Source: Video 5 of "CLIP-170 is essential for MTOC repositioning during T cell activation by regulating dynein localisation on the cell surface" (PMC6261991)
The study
The authors use live fluorescence imaging of Jurkat T cells (a human T cell line) to study the microtubule-binding protein CLIP-170, the motor protein dynein and the microtubule-organizing centre during T cell activation. Cells are activated on glass coated with anti-CD3ε and anti-CD28 antibodies.

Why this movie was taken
It is one of a set of two-colour movies that image pairs of proteins together at the cell surface touching the glass. A stimulated cell expresses wild-type CLIP-170-mEGFP, which binds the growing (plus) ends of microtubules, and CD3ζ-TagRFP-T, a subunit of the T cell receptor (TCR/CD3) complex. Both colours were captured simultaneously by TIRF, which lights only a thin layer next to the glass, at 37 °C after 20 min on the antibodies. Panels from left: CLIP-170 (grey), CD3ζ (grey), merge (CLIP-170 green, CD3ζ red), enlarged part of the merge. One frame per second; printed clock 0 to 29 s. Scale bars 5 µm, and 2 µm in the enlargement.

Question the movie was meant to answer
Where are CLIP-170 and the TCR/CD3 complex at the contact surface, how does each move, and what is their spatial relation?

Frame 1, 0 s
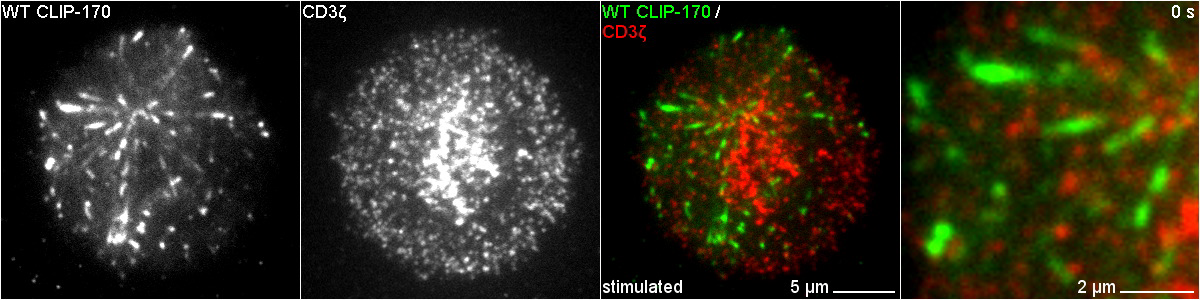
This Jurkat cell has spread into a flat, round contact about 20 µm wide on the activating antibodies and is in an established synapse-like state, with its microtubules and receptors already organised at the glass. CLIP-170 binds microtubule ends while they grow and soon comes off the older lattice behind, so each short dash marks a polymerising plus end. Many dashes line up along spokes that converge over one end of the central CD3ζ accumulation, about 4 µm from the middle of the contact, which suggests that the microtubule-organizing centre has already docked close to this membrane. The half of the contact nearest that point holds clearly more dashes than the far half. In other work, dynein at the contact pulls on microtubules to bring the centre there (PMC6608937), and CLIP-170 helps load dynein's partner dynactin onto plus ends.

CD3ζ reports the receptor complex: small clusters dot the whole contact and are densest centrally. In T cells generally, actin flow and then dynein carry receptor microclusters inward (PMC4923147), although antibodies fixed to glass can hold them back. Some of the central signal could also be CD3ζ in vesicles just beneath the membrane.

In the enlarged area, CLIP-170 dashes and CD3ζ spots lie mostly apart, with occasional contact at their edges. One frame cannot show motion; the movie will test whether plus ends travel with receptors, or simply grow past them.

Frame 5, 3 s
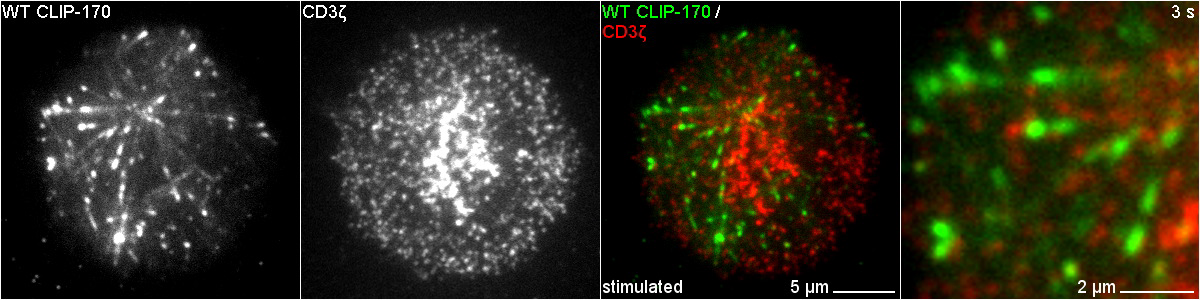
The microtubules are growing outward from the organizing centre, and their plus ends pass among receptor clusters that stay where they are. In the enlarged area CLIP-170 dashes advance away from the convergence point at roughly 0.2 to 0.3 µm/s, a speed expected for plus-end polymerisation, while the clearest CD3ζ spots beside them barely shift. Antibodies fixed to the glass are probably holding those receptors. The convergence point also keeps its place, which supports a docked centre over sliding of the whole array.

The brightest dash separates into at least two as it nears the cell edge, so it was probably several ends growing along one bundled track. A second dash shortens into a compact spot with a weaker one behind it, ending against a CD3ζ spot that neither moves nor changes shape. That looks like a chance encounter rather than capture, though three seconds is short. A paired CLIP-170 spot near the periphery hardly moves, perhaps because those ends have stalled.

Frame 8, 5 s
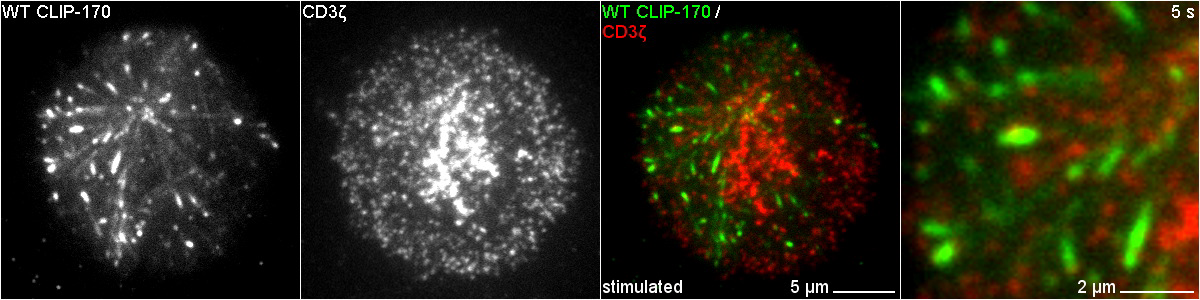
The plus end that had run up to a CD3ζ cluster keeps growing across it, which argues against capture and corrects the earlier impression that it ended there. Its CLIP-170 signal advances outward at about 0.2 to 0.3 µm/s, first touching the receptor spot and then overlapping it, with the leading tip now beyond. The CD3ζ spot is neither pushed nor dragged, so the microtubule is probably growing just beneath the membrane. Overlap at this resolution does not show binding.

The weaker signal behind this end disappears as the front one lengthens. It may have caught up along a shared track, or lost its CLIP-170. Beside the central receptor mass, two dashes in a row similarly become one long streak, suggesting ends in a bundle growing at unequal speeds. A new end appears farther out on a neighbouring spoke and within a second shifts about 0.3 µm, slightly nearer the centre, while dimming; its direction is not yet certain.

Most CD3ζ clusters hold their places, but a new CD3ζ streak, roughly 1.5 µm long, appears between two spokes and runs along their direction. Surface clusters here do not form that fast, so it is probably a tubule or vesicle carrying CD3ζ that has come close to the membrane. In T cells generally, an internal receptor pool moves along microtubules and recycles to the synapse (PMC6616304).

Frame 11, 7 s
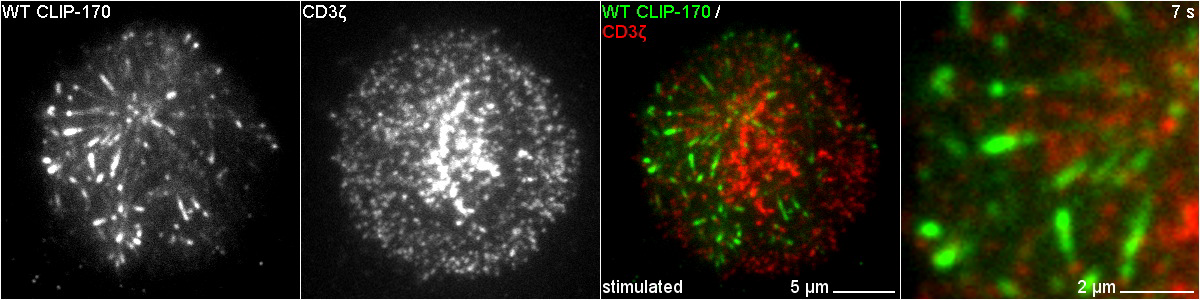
The plus end that was crossing a CD3ζ cluster has now grown clear of it, and the receptors stay behind, so this was a passing encounter without lasting capture or transport. Over two seconds its CLIP-170 signal advances about 0.5 to 0.6 µm outward, about the same rate as before contact, while the CD3ζ spot reappears beside its rear, close to where it was. A weaker CLIP-170 spot now follows, probably a second end using the same track.

The new CD3ζ streak does not stay put. It draws in toward the organizing centre, its middle shifting about 0.5 µm in two seconds, and gathers into a broad bright patch. No CLIP-170 dash rides on it, so plus ends are not carrying it; a tubule retracting along a microtubule, perhaps by a minus-end motor, is a guess that fits the speed and direction.

Beside the central receptor mass, the long CLIP-170 streak stretches and dims, as expected if bundled ends are drawing apart. On the next spoke, the recently appeared end brightens and shifts farther toward the centre, with a fainter tail on its outer side. Either that microtubule grows inward or a new end has arrived behind a fading one. Compact CLIP-170 spots near the cell edge scarcely move, perhaps because the border stalls growth.

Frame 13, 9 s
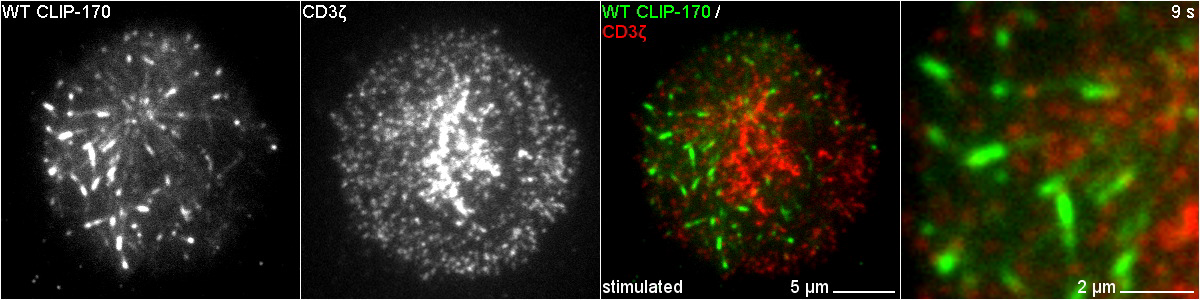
Plus ends are growing in both directions through this receptor field, although most still run outward. On the spoke left ambiguous earlier, the CLIP-170 signal keeps advancing toward the centre at about 0.2 µm/s, bright in front with a weaker tail on its outer side. That favours a microtubule growing inward over a new arrival behind a fading end. It may have bent back at the periphery or been nucleated away from the organizing centre. Another end grows outward and comes alongside it, so the two nearly touch, probably on crossing tracks.

The end that passed the CD3ζ cluster continues outward at about 0.2 µm/s, while its faint follower fades. Near the edge, one immobile CLIP-170 spot dims sharply, as expected when a stalled end stops polymerising and loses CLIP-170. A new dash emerges on a spoke through receptor-rich membrane and overlaps CD3ζ only briefly. The receptor clusters keep their places, so neither direction of growth visibly carries them.

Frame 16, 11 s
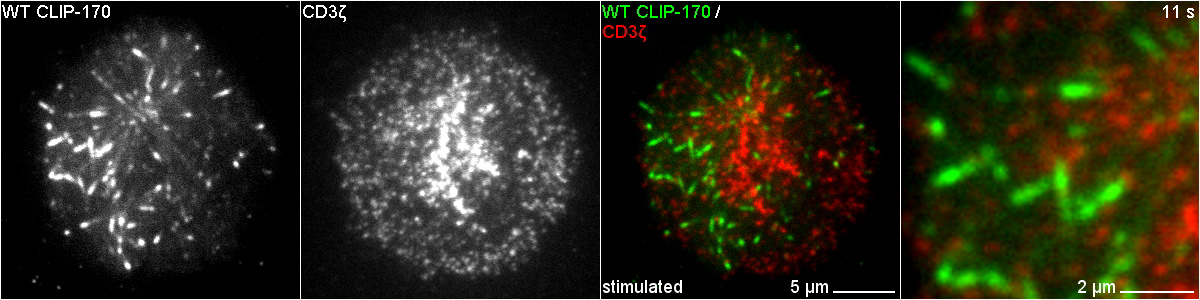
Plus ends growing in opposite directions are passing each other without deflecting or stalling, which fits separate microtubules on crossing tracks. The inward-growing end keeps going straight at about 0.4 µm/s, while its outward neighbour slides away from it at roughly 0.3 µm/s. This persistence makes inward growth the firmer reading. The inward end's tip now reaches a CD3ζ patch beside the central mass. The patch stays put, and whether the tip stops there or crosses it is not yet clear.

Closer to the cell edge, one bright dash separates into a front that runs outward at about 0.5 µm/s and a weak CLIP-170 spot that hardly moves. This was probably two ends overlapping, one of which has slowed or stalled. Growth speeds therefore differ between neighbouring microtubules, and my earlier 0.2 to 0.3 µm/s is too narrow a range. New streaks also extend from the organizing centre toward the nearest border. The centre and the CD3ζ clusters hold their places.

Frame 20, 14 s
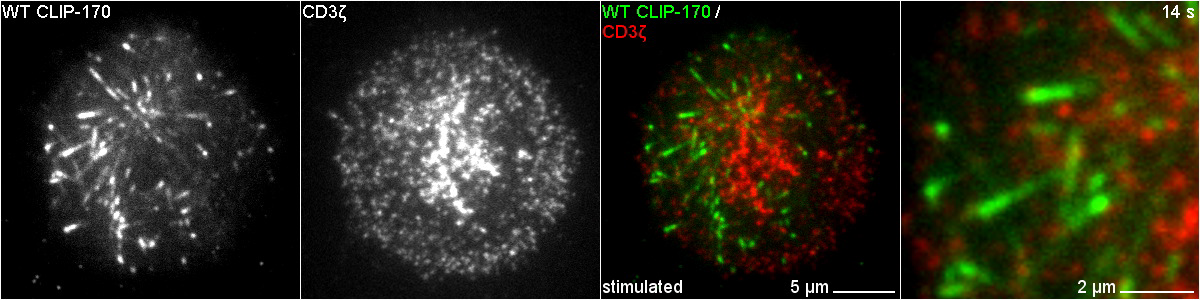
The outward-growing plus ends keep polymerising through the receptor field, while ends reaching the border slow down and lose CLIP-170. The outward neighbour of the inward-growing end advances about 1 µm in three seconds, trailing a longer CLIP-170 tail, as expected if it grows faster than CLIP-170 leaves the lattice, or if another end follows in the same bundle. On a spoke nearby, a tip moving at about 0.3 µm/s grows onto a CD3ζ spot that stays in place, another passing overlap so far.

The inward end does not stop at the edge of the CD3ζ patch. It moves over it, then slows and dims, probably pausing or tilting out of the TIRF layer; receptor capture is possible but unsupported.

Near the edge, the front that ran at 0.5 µm/s drops to below 0.2 µm/s and shrinks to a spot, its stationary partner disappears, and another peripheral dash fades completely. This fits growth stalling at the border.

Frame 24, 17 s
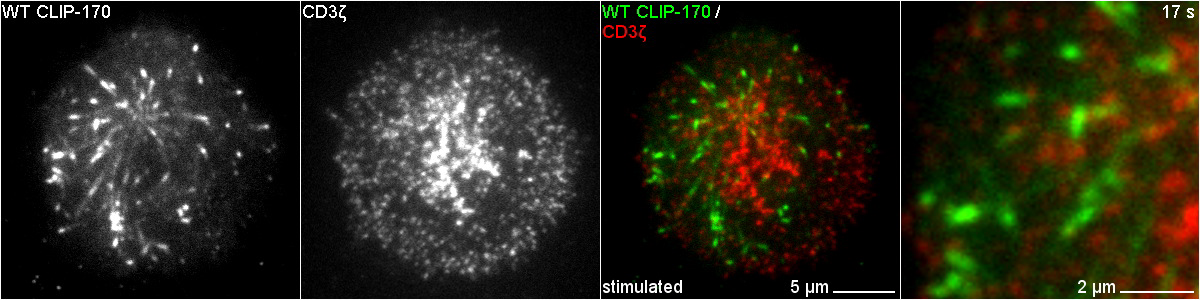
The inward-growing plus end that had dimmed over the CD3ζ patch brightens again and grows off it at about 0.2 µm/s, leaving the receptors in place. My suggestion that it was pausing or tilting away was therefore at most a brief episode, and capture by the patch is now unlikely. Likewise, the outward tip that had just reached a CD3ζ spot passes completely beyond it, fast at first and then more slowly, while the spot keeps its position.

The outward end with the long CLIP-170 tail advances about 0.9 µm but shortens to a compact dash, as expected when growth slows and CLIP-170 leaves the older lattice. A separate CLIP-170 spot appears behind it, probably another end entering the TIRF layer or restarting growth. Nearer the central receptor mass, paired spots draw out into an outward streak, consistent with ends separating within a bundle. At the border, another stationary spot fades out.

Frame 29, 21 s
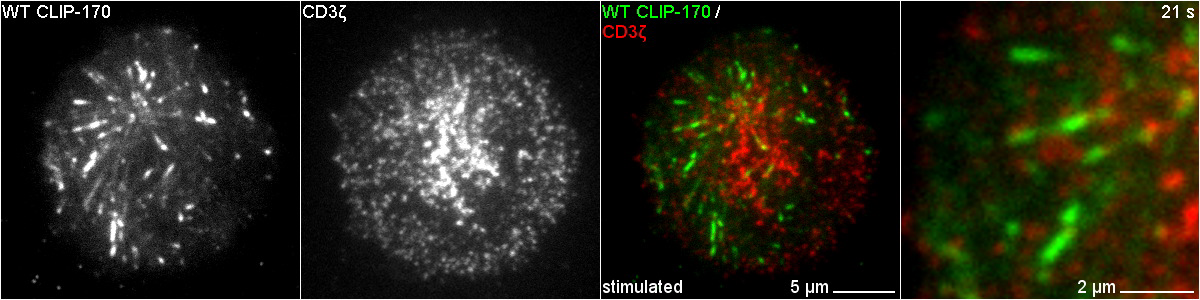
Successive plus ends are using the same or closely parallel tracks past receptor clusters that stay in place. The long outward streak resolves into two CLIP-170 signals: the front advances about 0.2 µm/s, its follower nearer 0.1 µm/s, so they are probably two microtubule ends growing at unequal speeds. The CD3ζ spot under the leading tip at the start now lies in the gap between them, passed without moving.

Nearer the organizing centre, a new outward end skirts the larger CD3ζ patch and in the last second or two runs at about 0.5 µm/s onto a small receptor spot; a second end follows behind. The microtubule I called inward-growing continues away from the patch across this outward track, then fades, perhaps by stalling or leaving the TIRF layer; its path now looks more crosswise to the spokes than strictly inward. At the border, a bright dash loses its CLIP-170 within about two seconds, again consistent with stalled growth.

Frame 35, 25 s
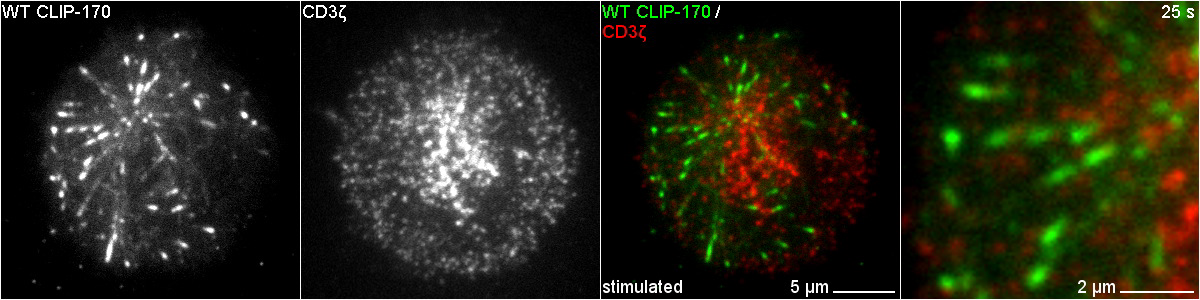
Microtubule plus ends are following one another along shared tracks, now three in a row past receptors that mostly stay in place. On the spoke where one end had run onto a small receptor spot with another behind it, the leading CLIP-170 signal advances just under 0.2 µm/s, pausing briefly midway, while its follower gains on it at 0.2 to 0.25 µm/s and a third end comes up behind. This supports several microtubules in a bundle. On the neighbouring spoke an end grows outward at a similar speed, with another behind it.

The broad CD3ζ patch beside the triple track breaks the pattern: within about four seconds it fades to the level of the surrounding membrane, and over the first three its remaining signal shifts outward by roughly 0.7 µm. Bleaching is far slower than this, and neighbouring clusters keep their brightness. Since the patch also gathered within seconds earlier, it is probably a CD3ζ-containing compartment beneath the membrane that now breaks up or leaves the TIRF layer. Ends pass alongside it at a similar speed, but none stays attached to it.

Toward the border, one dash slows and fades as a new end appears nearby and grows outward. Another brightens at the edge with its tail along the border, so it may be bending there.

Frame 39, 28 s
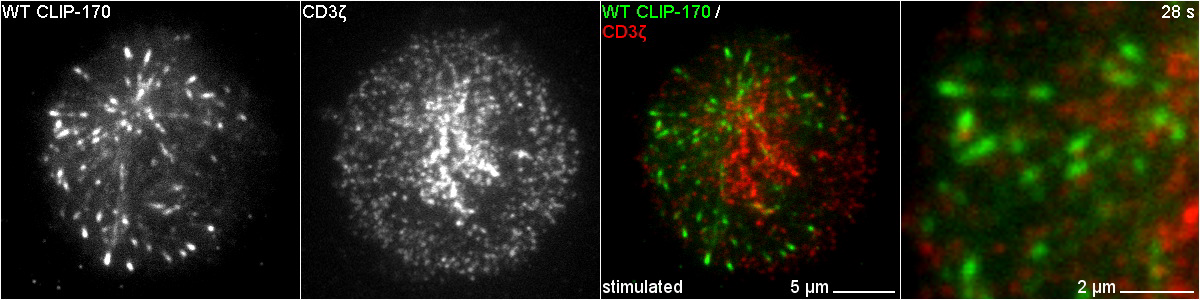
Microtubule plus ends keep growing outward past receptors that stay put, and one at the border appears to turn. The end whose tail lay along the edge advances about 0.6 µm, mostly in the last two seconds, running along the border and slightly inward. This supports the suggested bending; some ends are therefore deflected while others stall.

The leading end on the triple track lengthens its CLIP-170 signal, then shortens as it advances at about 0.15 µm/s, while the middle one dims and moves a little faster. Both move along their own slanted axes, with hardly any sideways displacement, so growth alone explains them. Only the third signal also drifts about 0.2 µm across its axis, close to what can be resolved; it may be on a slightly different track. Nearby CD3ζ spots do not follow. Where the broad CD3ζ patch lay, the signal remains at the level of the surrounding membrane, so whatever formed it has not come back into view.

Another end passes over a CD3ζ spot at 0.2 to 0.3 µm/s and leaves it behind, with a new end appearing on its line. The organizing centre and central CD3ζ mass hold position, so no sustained co-transport is visible.

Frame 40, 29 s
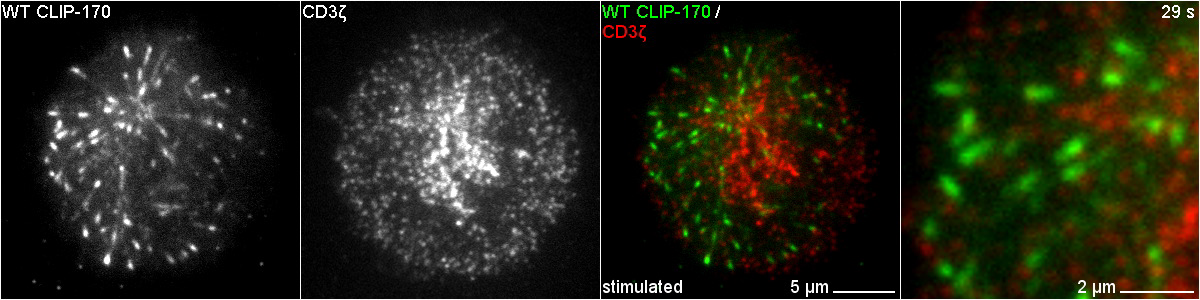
Microtubule plus ends keep growing past receptors that do not follow them. Two neighbouring ends on adjacent tracks each advance only about 0.1 to 0.2 µm in this second, and one of them brightens as it goes, as if gathering more CLIP-170; the CD3ζ spots beside both stay put. Nearer the border, CLIP-170 on a long streak concentrates toward its outer end, so a second end may be catching up with a slowing one. A bright dash lying across the spokes appears where there was only weak signal, probably an end that resumed growth or entered the TIRF layer. Another end fades.

Over the 29 s, CLIP-170 moves mainly outward from a stationary convergence point, while most CD3ζ keeps its place: about two thirds of the clusters seen at the start still have a counterpart within a quarter of a micrometre, against a quarter expected by chance. The clear exception is the patch that gathered and dispersed within seconds, and no plus end carried it. The movie therefore gives no sign of sustained co-transport, though it cannot exclude short-lived interactions or slower receptor movement.

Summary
This activated Jurkat cell keeps a polarised microtubule array at its contact with the glass, and its plus ends grow through a nearly stationary receptor field. CLIP-170 marks ends while they polymerise. From 0 to 29 s its dashes radiate from a steady convergence point over one end of the central CD3ζ mass, probably a docked organizing centre about 4 µm from the middle of the contact. Most ends grow outward, typically at 0.1 to 0.3 µm/s with brief runs near 0.5; the rest run crosswise and a few inward.

From 3 to 7 s one end reaches a CD3ζ spot, crosses it and leaves it behind. Between 4 and 20 s another grows obliquely across the spokes, ending about 3 µm nearer the centre, over a CD3ζ patch and off again. From 21 to 25 s two, then three, ends follow one another on shared or closely parallel tracks. Near the border, CLIP-170 signals slow and fade (9 to 21 s), probably as growth stalls, and one end turns along the edge (25 to 28 s).

One CD3ζ structure is not stationary: a streak appears at 4 to 5 s, gathers into a patch by 7 s, persists, then disperses from 21 to 25 s.

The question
CLIP-170 lies on growing ends along mainly radial microtubules, whereas CD3ζ forms clusters across the contact, densest centrally. Most CD3ζ clusters keep their place: about two thirds can still be matched after 29 s, and the field shows no general inward flow. The fixed antibodies probably hold them. The two proteins are largely separate. CD3ζ under CLIP-170 dashes exceeds that of nearby membrane by only about a tenth of a cluster's brightness, small enough for leakage between channels to contribute, and individual overlaps are brief (3 to 7 s, 14 to 17 s).

The movie answers location and CLIP-170 motion clearly, and shows that most CD3ζ is immobile over half a minute. One cell cannot exclude slow transport of a few clusters, brief binding or movement above the TIRF layer, and overlap at this resolution does not show binding. Dynein was not imaged here.

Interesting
The CD3ζ patch is the largest lasting change in the receptor channel. A streak contracts about 0.5 µm toward the organizing centre in 2 s, and the patch later disperses with an outward shift of about 0.7 µm. It is probably an intracellular tubule or vesicle cluster; an internal receptor pool that recycles to the synapse is known in T cells (PMC6616304). A second cell in this movie set, imaged for dynein and CD3ζ, also shows a central CD3ζ extension that shortens, lengthens and swells within seconds. Confidence is moderate for an internal compartment, low for motor transport. Comparing surface-labelled receptor with total CD3ζ and a vesicle marker, with acute dynein inhibition, would test it.

The array is lopsided from the first second: the half of the contact nearest the organizing centre has nearly twice as many CLIP-170 dashes as the far half, although CD3ζ is equal in both. On the sparse side most tracked ends do not run radially. Diffuse CLIP-170 is weakest there too, so the cytoplasm may lie farther from the glass, beyond the TIRF layer; fewer microtubules is the alternative. The asymmetry is sure, its cause not. Imaging labelled tubulin in three dimensions, in many cells, would test this.

Ends follow one another at unequal speeds (17 to 28 s), consistent with bundled or parallel microtubules. They move along their own axes with little sideways shift, so there is no clear sign of motors sliding the bundle. Tubulin imaging would show whether the tracks are shared.

